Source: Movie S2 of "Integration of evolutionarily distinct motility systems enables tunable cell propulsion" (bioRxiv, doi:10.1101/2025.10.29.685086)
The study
The authors use single-cell imaging, tracking and simulations to ask how the predatory soil bacterium M. xanthus uses its two surface motility systems, gliding (A-motility) and type IV pili-driven twitching (S-motility).

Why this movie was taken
It is part of a predation assay. M. xanthus cells with both systems intact (A⁺S⁺) and expressing AglZ-YFP were spotted beside E. coli prey on 1.5% nutrient-poor agar and imaged after 48 h together. Green: AglZ-YFP, a cytoplasmic component of the gliding machinery, imaged by TIRF near the substrate; clusters fixed relative to the substrate are read as adhesion sites, others as mobile. Red: E. coli carrying HU-mCherry, imaged by HILO. Three panels show three regions: A, large swarms; B, small swarms; C, isolated cells. One image every 5 s; printed clock 0 to 490 s; playback about 50× real time. No scale bar is visible in the frames supplied.

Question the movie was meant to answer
Are AglZ-YFP clusters present in each of the three regions, and how do any clusters behave over time?

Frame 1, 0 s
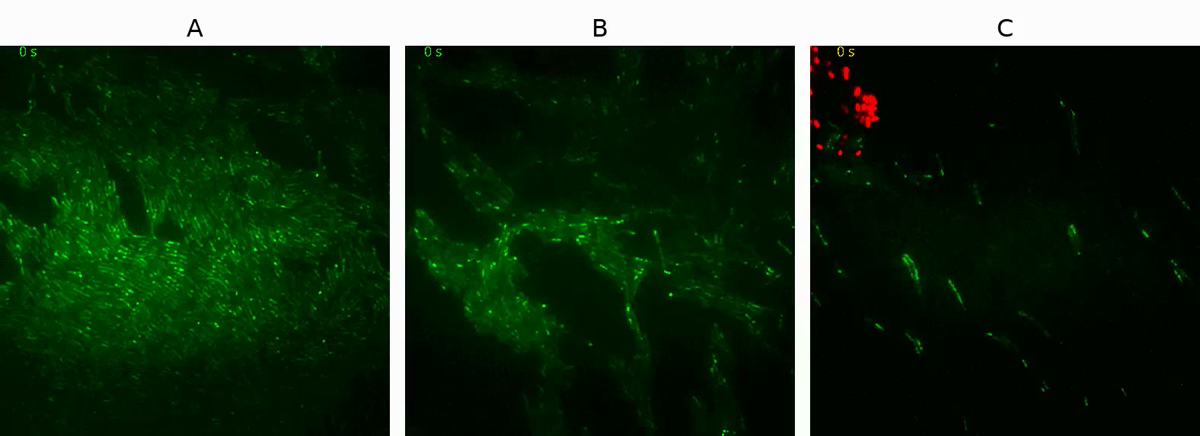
*Myxococcus xanthus* crosses surfaces with two engines. From other work, Agl–Glt gliding complexes assemble near the leading pole with AglZ and MglA on the cytoplasmic side; proton-driven motors work against sites that grip the substrate, so the cell advances past fixed clusters that disperse near its rear (PMC4014417). Type IV pili extend from the leading pole, bind the surface or neighbours, and retract to pull, classically in groups. Gliding also helps predators penetrate prey colonies, where they kill on contact (PMC8460266). Because these cells have both systems, the experiment asks whether gliding machinery still clusters within groups as well as in lone cells, and whether those clusters hold to the substrate or travel.

After 48 h with prey, AglZ-YFP is already clustered in all three regions. The large swarm is a crowded sheet dense with puncta around three cell-free gaps, one of them small and walled off from the central gap by only a thin bridge of cells. Small swarms form rafts and narrow streams, with bright foci over a hazier background, probably unclustered AglZ from packed cells. Isolated cells carry one to several foci along slender bodies. HU-mCherry-labelled *E. coli* are seen only beside the isolated cells, several of which lie among the prey; the swarm panels carry no prey signal at all, so they cannot tell us whether prey were eaten there. Gliding complexes are therefore probably assembled everywhere, but one frame cannot separate adhesions from mobile clusters.

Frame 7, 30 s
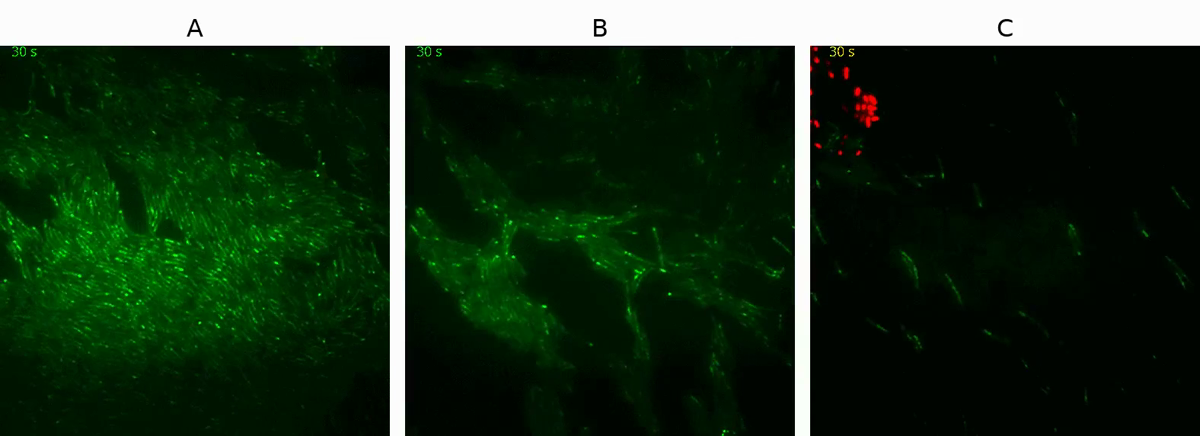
Isolated *Myxococcus* cells keep their AglZ clusters through this half minute and travel only a small fraction of a cell length. Most hold their position and orientation, including the side-by-side pair, while a cell just outside the prey patch creeps toward the pole of the next one. A mean gliding speed of about 4 µm/min for a cell about 7 µm long (PMC4014417) would give roughly a quarter of a cell length in 30 s, so these cells are slow or paused. Foci in a stationary cell are fixed relative to both cell and agar, so they cannot yet be called working adhesions. The single-step dimming of the isolated cells at 5 s is shared by the *E. coli*, so it is an illumination or bleaching effect, not machinery disassembly.

Among the prey the picture differs. Foci in the *Myxococcus* cells lying there go on fading after that step, and one already dim *E. coli* cell nearby fades too, while the bright prey stay steady. Predators are known to disassemble gliding clusters on lytic contact (PMC8460266), but cells lifting out of the thin illuminated layer would look similar.

In both swarms the foci change in place and brightness while the raft outlines and gaps largely persist, probably through small cell movements, cluster turnover or both. In the small swarm's main raft, fewer foci stand out above the haze.

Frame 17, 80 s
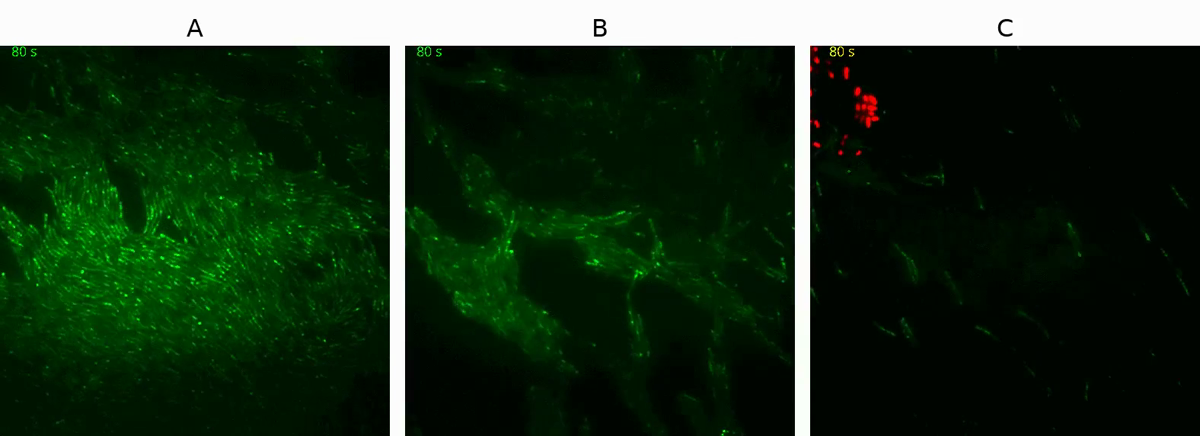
Isolated cells begin to slide along one another. In the side-by-side pair, one cell moves lengthwise out of the pair by about a third of a cell length, so the two overlap only over part of their bodies. A focus in the overlap stays in place as the leading end moves out past it, which is how a gliding adhesion should behave, although the focus could belong to the partner. Below them two neighbours draw closer. Foci remain, only slightly fainter than at 30 s.

Among the prey, AglZ foci in the *Myxococcus* cells have almost faded away, and the dim *E. coli* cell beside them is lost by 80 s while brighter prey persist. Contact killing with dismantling of the gliding clusters would explain both, but so would predator and prey leaving the focal plane, so I treat it as a candidate event only.

In the large swarm, the aligned group between the two larger gaps creeps progressively along the left-hand gap's edge, and the small gap beside the central one shrinks as cells move into it. Both large gaps keep most of their shape. Motion is local and probably slowed by packing; pili or pushing neighbours could also move these cells.

In the small swarm, the stream hanging from the raft junction thins toward a single-cell thread but still joins the rafts.

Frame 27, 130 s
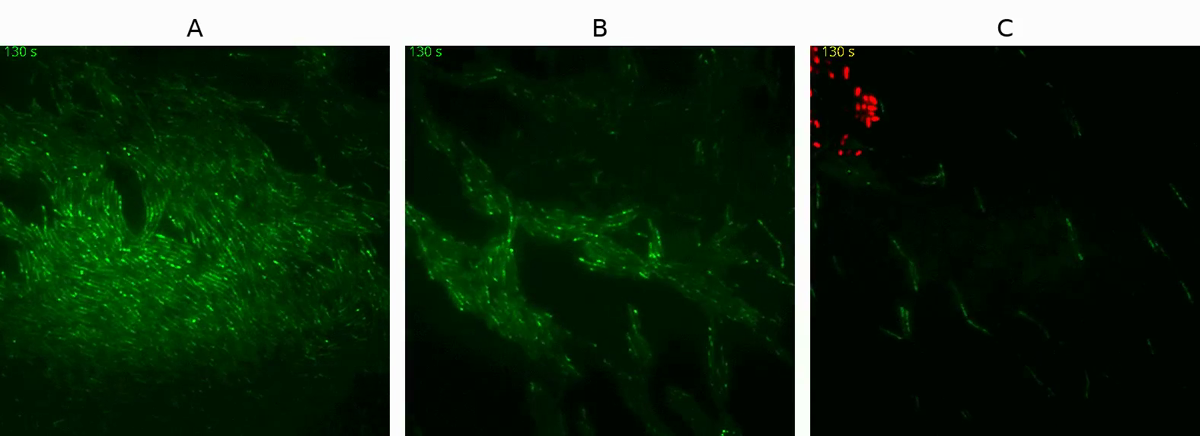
Cells in all three regions now change neighbours while keeping AglZ clustered, so the machinery persists during movement in groups and alone. The clearest event is in the small swarm: the narrow stream hanging from the raft junction parts at about 95 s. Its last linking cells draw up into the raft on one side and stay with the stream on the other, leaving a cell-free break. Either engine could do this: gliding adhesions driving single cells, or pili pulling them toward neighbours.

In the large swarm, the aligned group between the two larger gaps continues along the left-hand gap, its front edge shifting slowly past it. The central gap largely holds its shape, suggesting cells slide along its margin rather than fill it, while the small gap beside it goes on shrinking.

Among isolated cells, the two approaching neighbours now lie end to end, and the sliding cell has drawn out of the side-by-side pair until little more than its rear end touches its old neighbour. Its foci remain visible.

Beside the largest prey cluster, a *Myxococcus* cell settles along the edge and shows AglZ foci there. It is touching or nearly touching prey, but the *E. coli* show no clear loss in this interval, so contact has not yet led to visible killing.

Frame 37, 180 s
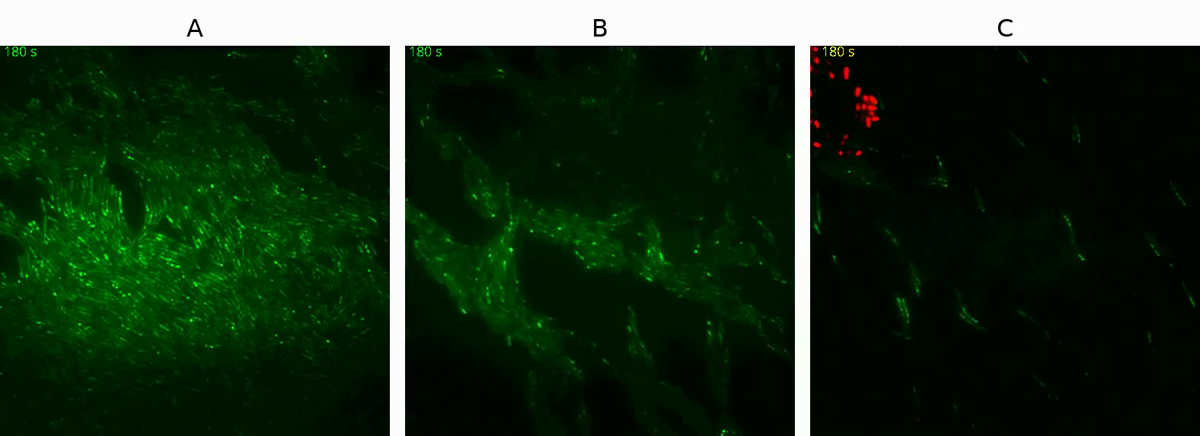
Isolated *Myxococcus* cells make and break contacts, still with AglZ foci. The two that had met end to end slide into a shorter, overlapping cluster. Over the same time the cell that had been drawing out of its pair loses contact at about 150 s and lies alone, carrying two foci that barely shift. Gliding past a neighbour could do both, as could pili pulling on it, so contact here is readily reversible. In the group beside them a parallel pair brightens while a third cell still crosses its foot.

Near the prey, the bent cell or cell pair straightens and turns. The *Myxococcus* cell on the edge of the largest prey cluster stays put, but its AglZ becomes smoother, with fewer distinct foci. Gliding clusters are known to disassemble on lytic prey contact (PMC8460266), yet these *E. coli* show no clear loss, so a change of height above the agar is as likely.

In the large swarm, cells between the two larger gaps stand in increasingly parallel files along the central gap, which stays open; the small gap beside it has shrunk to about half its starting area. This suggests that packing steers movement along the margins. In the small swarm, a small cluster standing off the right-hand raft draws down toward it, making that edge more compact.

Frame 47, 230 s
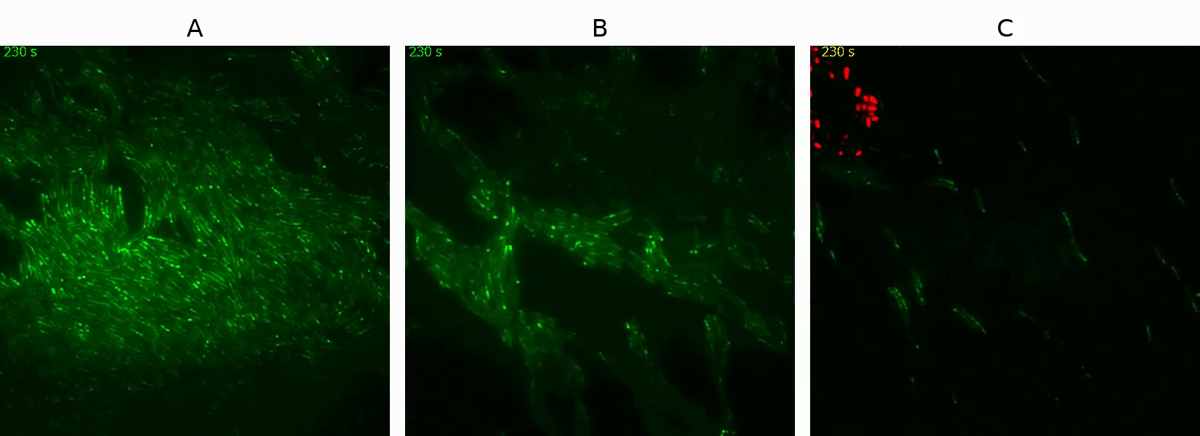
An isolated cell reverses direction and moves its gliding machinery to the other pole. The cell that had left its pair stops at about 200 s and turns back toward its old neighbours; AglZ, until then spread along the body toward the far end, becomes concentrated in a bright focus at the new leading end by 230 s. Reversal with pole switching of motility proteins is well known in this species (PMC2907295), and it explains why lone cells can return to the group they left.

In the large swarm, the small gap beside the central gap stops shrinking and opens again into a larger triangular space, leaving only a thin bridge of curved cells between the two. Its borders are lined by aligned, focus-bearing cells, so it probably forms as neighbouring streams move apart; gliding, pilus pulling or pushing could drive this. The file on the central gap's left margin edges forward by perhaps a sixth of a cell length while several of its nearly evenly spaced foci stay in place. These are candidate adhesions, though packed cells make ownership uncertain.

In the small swarm, the rafts stay joined while foci near the junction regroup, and one bright focus on the main raft's open margin strengthens without moving. Among the other isolated cells, the compact group lengthens as one cell extends beyond it. The pair near the prey partly separates, and the *E. coli* remain unchanged.

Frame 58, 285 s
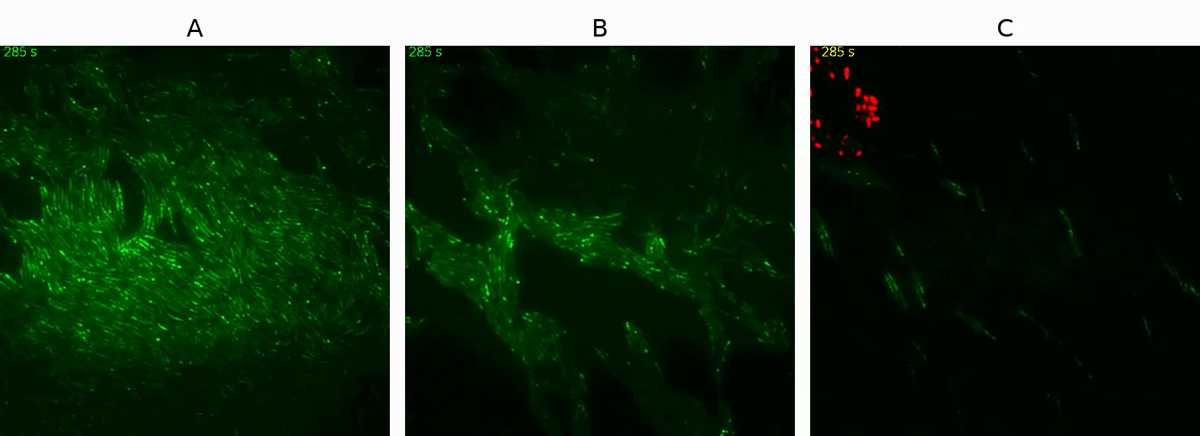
A cell in the small swarm now moves past AglZ clusters that stay fixed to the agar. It projects from the raft junction into open space, and its front advances by about a quarter of a cell length, turning as it goes so the cell looks hooked. Two foci behind that front hold their places throughout these 55 s. A stalled cell cannot explain this, because the front moves forward, so these are the best candidates so far for gliding adhesions. Pili could still add pull at the front. The focus on the main raft's open margin also stays put, but there the cell's poles are not resolved.

In the small swarm's main raft, cells align into parallel files, and in the right-hand raft foci line up along longer rows, probably as cells slide past one another.

In the large swarm, the triangular space beside the central gap keeps growing, roughly doubling its area, while curved, parallel cells gather in the bridge. The file on the central gap's left margin goes on edging forward past foci that mostly hold.

Among isolated cells, the one extending beyond the compact group now lies apart from it, the reversed cell keeps heading back with its brightest foci at the front, and another pair lengthens by sliding. *E. coli* show no clear loss.

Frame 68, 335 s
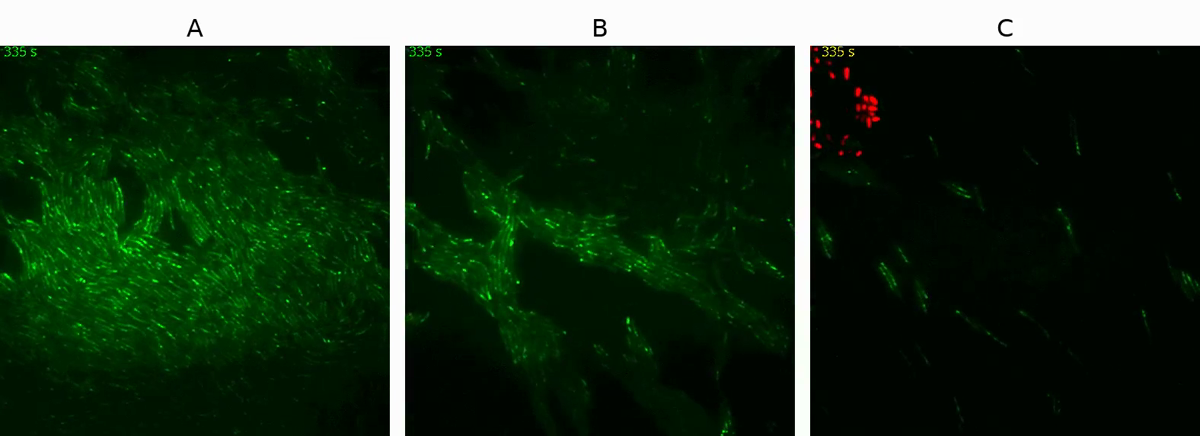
An isolated cell glides out of its pair over AglZ clusters that stay nearly fixed to the agar. Its front moves steadily at about a third of a cell length per minute, turning a compact pair into a longer line, while two foci already laid down behind the front shift only slightly and a further cluster rides at the advancing end. This is the arrangement expected of gliding: mobile clusters at the leading pole, adhesions along the body. Pili may still contribute at the front. In the small swarm, the hooked cell at the junction likewise keeps advancing past its fixed foci, so the same behaviour occurs in a cell still attached to a group.

The small swarm's right-hand raft consolidates into a broader stream. The notch along its upper edge fills, and focus-bearing cells line up along the far end. Cells probably slide past one another into the open space; lateral contact probably then keeps the rods parallel.

In the large swarm, cells beside the triangular space gather into a compact, parallel bundle with a blunt free end as the space continues to widen. The file on the central gap's left margin creeps forward again while most of its foci hold.

Near the prey, two isolated cells join into a single cluster. The *E. coli* remain unchanged.

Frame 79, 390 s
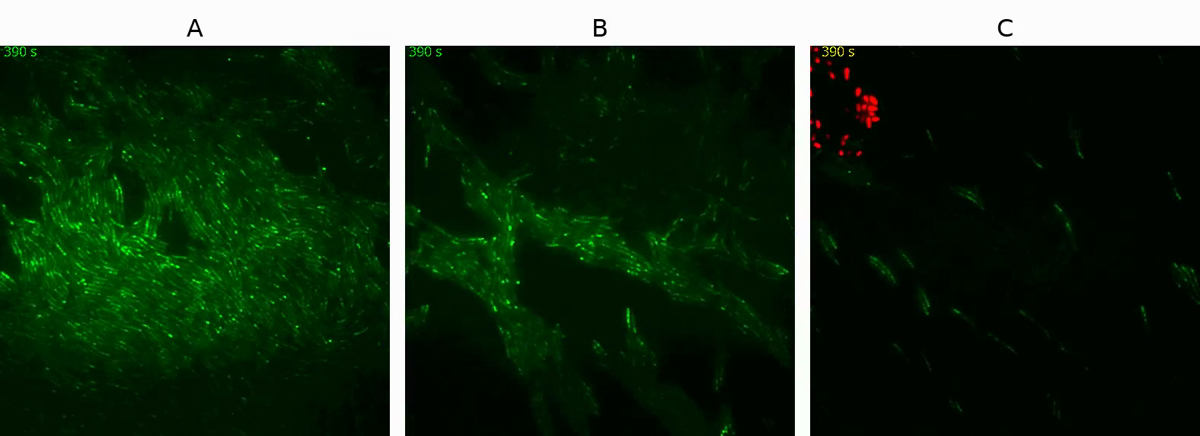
The departing isolated cell separates from its partner at about 365 s, and its adhesions behave as gliding predicts. Its front keeps the same steady pace, the two older foci stay nearly in place, and the rearmost of them disappears as the cell's rear reaches it. Newer foci left behind the advancing end settle in turn. Dispersal at the rear is what lets a gliding cell free itself (PMC4014417).

In the small swarm, a cell projecting from the detached stream extends into open space by about a quarter of a cell length, adding a focus at its front while the rear ones hold. The right-hand raft acquires a fork: focus-bearing cells coming from outside join its upper edge as a branch standing apart from the lower stream, so the raft's compact outline is temporary.

In the large swarm, cells bordering the triangular space pull back and merge with the surrounding sheet, and the gap grows by almost half. The small spur projecting into it fades, and the blunt-ended bundle loses its distinct outline. The curved bridge to the central gap survives, so cohesion, probably through side contact and pili, still holds that thin margin together. The file across the central gap creeps on slightly with most foci in place.

Several other isolated cells shift by a fraction of a cell length. The *E. coli* show no clear loss.

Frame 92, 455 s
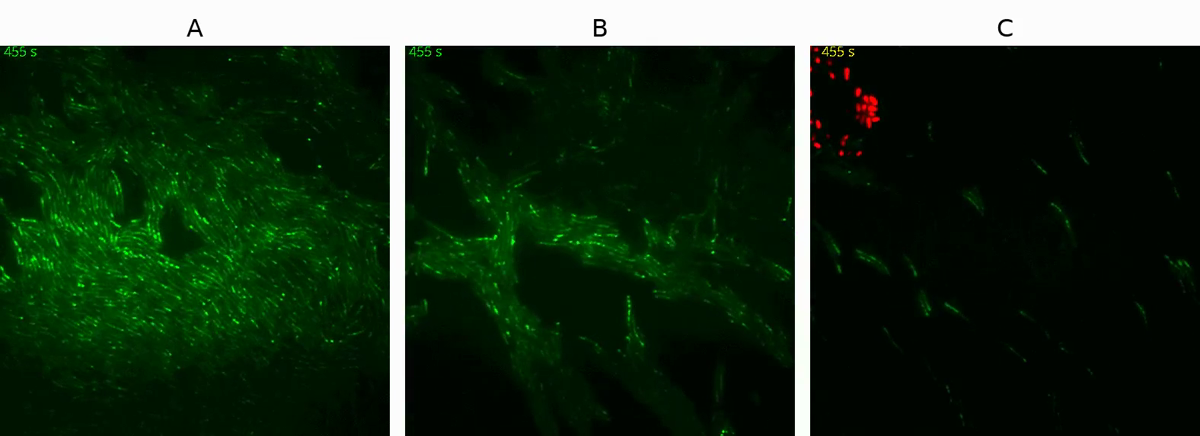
In the small swarm, the cell projecting from the detached stream advances into open space by more than a third of a cell length, leaving a lengthening row of AglZ foci behind its front. The older foci hold nearly still and new ones appear ahead of them, so this row is being laid down on the agar rather than carried forward. Gliding is the likeliest engine, since no neighbour lies ahead to pull on. The long-lived focus on the main raft's open margin, fixed until about 430 s, disappears, so it was a lasting but reversible structure.

The isolated cell that left its pair repeats the pattern: its next older focus vanishes as the rear passes, while newer foci persist and a bright cluster sits at the leading end. One parallel pair near the prey splays into a wedge, and members of the compact group shift and separate slightly. *E. coli* show no clear loss.

In the large swarm, cells between the two gaps gather into a tightly curved, parallel bundle that sweeps from the sheet below the central gap into the bridge. The disordered fan there resolves into nested arcs, and the neighbouring gap widens a little further. Cells probably slide along one another and bend where the stream turns, with side contact keeping them aligned; foci persist through the turn. The left-hand file still edges slowly forward.

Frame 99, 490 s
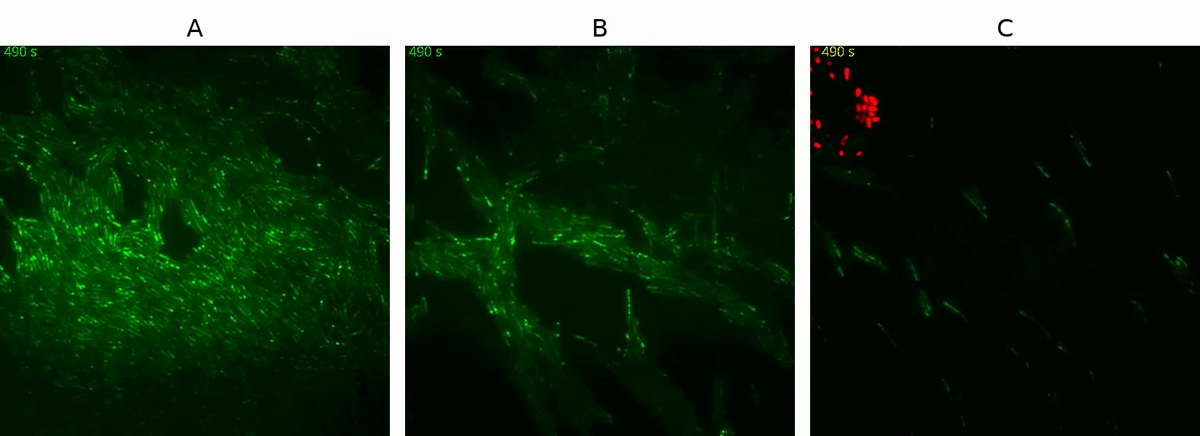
In the small swarm, the projecting cell keeps gliding into open space, its tip advancing by roughly a seventh of a cell length while most of the nearly evenly spaced AglZ foci behind it stay within a small fraction of their spacing. The row is therefore fixed to the agar and the cell moves past it. The cluster at the tip moves with the cell, so fixed and mobile clusters coexist in one body. Foci also stand out along the stream below the junction, where cells probably continue sliding in files.

In the large swarm, the nested arcs, curved bridge and both gaps persist with local shuffling; the triangular gap has stopped growing, so the turn is now a slowly changing packing pattern. Among isolated cells, one pair shortens and spreads, while the cell that had reversed slides closer to its neighbour below, with its brightest signal toward the leading end.

Across the movie, AglZ clusters occur in all three regions and survive movement and contact. About two-fifths to half of foci are matched in place after 30 s and about a fifth to a quarter after 60 s, far above chance and similar in all three regions. That figure includes foci in stalled cells, but the moving cells show that some are true candidate adhesions. Bright *E. coli* show no clear loss.

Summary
*Myxococcus xanthus* glides when Agl–Glt complexes grip the substrate and motors drive the cell past them, while polar type IV pili pull by retracting (known from other work). Here AglZ-YFP is clustered from 0 s in large swarms, small swarms and isolated cells, and remains so to 490 s as cells rearrange.

In the small swarm, the stream hanging from the raft junction breaks at about 95 s. A cell at the junction advances round a bend from 230 s, and another projects steadily into open space until 490 s. In the large swarm, a small gap present from the start shrinks to about half its area by 180 s, then reopens and grows severalfold by 455 s, bordered by a curved bridge. Isolated cells meet, align and separate; one leaves its pair at about 150 s, reverses at about 200 s and returns with AglZ at its new leading end.

Either motility system, or pushing, could move packed cells; in cells advancing into open space, gliding is likeliest. Bright *E. coli* persist. One dim prey cell fades by 80 s, as do AglZ foci in *Myxococcus* cells lying among the prey, but loss of focus could explain both.

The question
The movie answers the first part clearly: AglZ-YFP clusters are present in all three regions throughout. The sudden dimming of isolated cells at 5 s is shared by the prey signal, so it is an imaging effect; their foci then stay about as bright.

It also largely answers the second part. Where a moving cell can be followed, clusters are of two kinds. Some stay nearly fixed to the agar while the cell's front advances past them, and in an isolated cell they vanish as its rear arrives (285–455 s). The small-swarm junction cell and projecting cell hold rows of foci in the same way. Others ride at the advancing end. In the large swarm a file beside the central gap creeps forward by about half a cell length (180–455 s) while individual foci mostly hold, which suggests the same, less securely because cells overlap. About 37–48% of foci are matched in place after 30 s and 18–26% after 60 s, similarly in all three regions and far above chance (2–5%). This counts foci in stalled cells, so it is not the share of true adhesions.

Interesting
1. Advancing cells leave nearly evenly spaced rows of fixed foci, as in the projecting small-swarm cell (335–490 s). Gliding complexes may be laid down at regular intervals of travel, or the spacing may be set within the cell. The rows are clear, but their cause is uncertain. Kymographs of single cells moving at different speeds would separate these.

2. An isolated cell leaves its neighbour, reverses and returns with its machinery switched to the other end (80–490 s). Reversal may help lone cells rejoin a group, or may be a chance clock event. I am confident of the reversal, but not of its purpose. Comparing reversal rates near and far from neighbours, and in non-reversing mutants, would help.

3. The large swarm closes then reopens a gap bordered by curved cells (0–490 s). Diverging streams and cohesion may shape it, or local substrate wetness may exclude cells. I am confident of the gap's changes, but the mechanism is a guess. Segmented cell velocities in motility mutants, combined with surface-height imaging, could separate these.

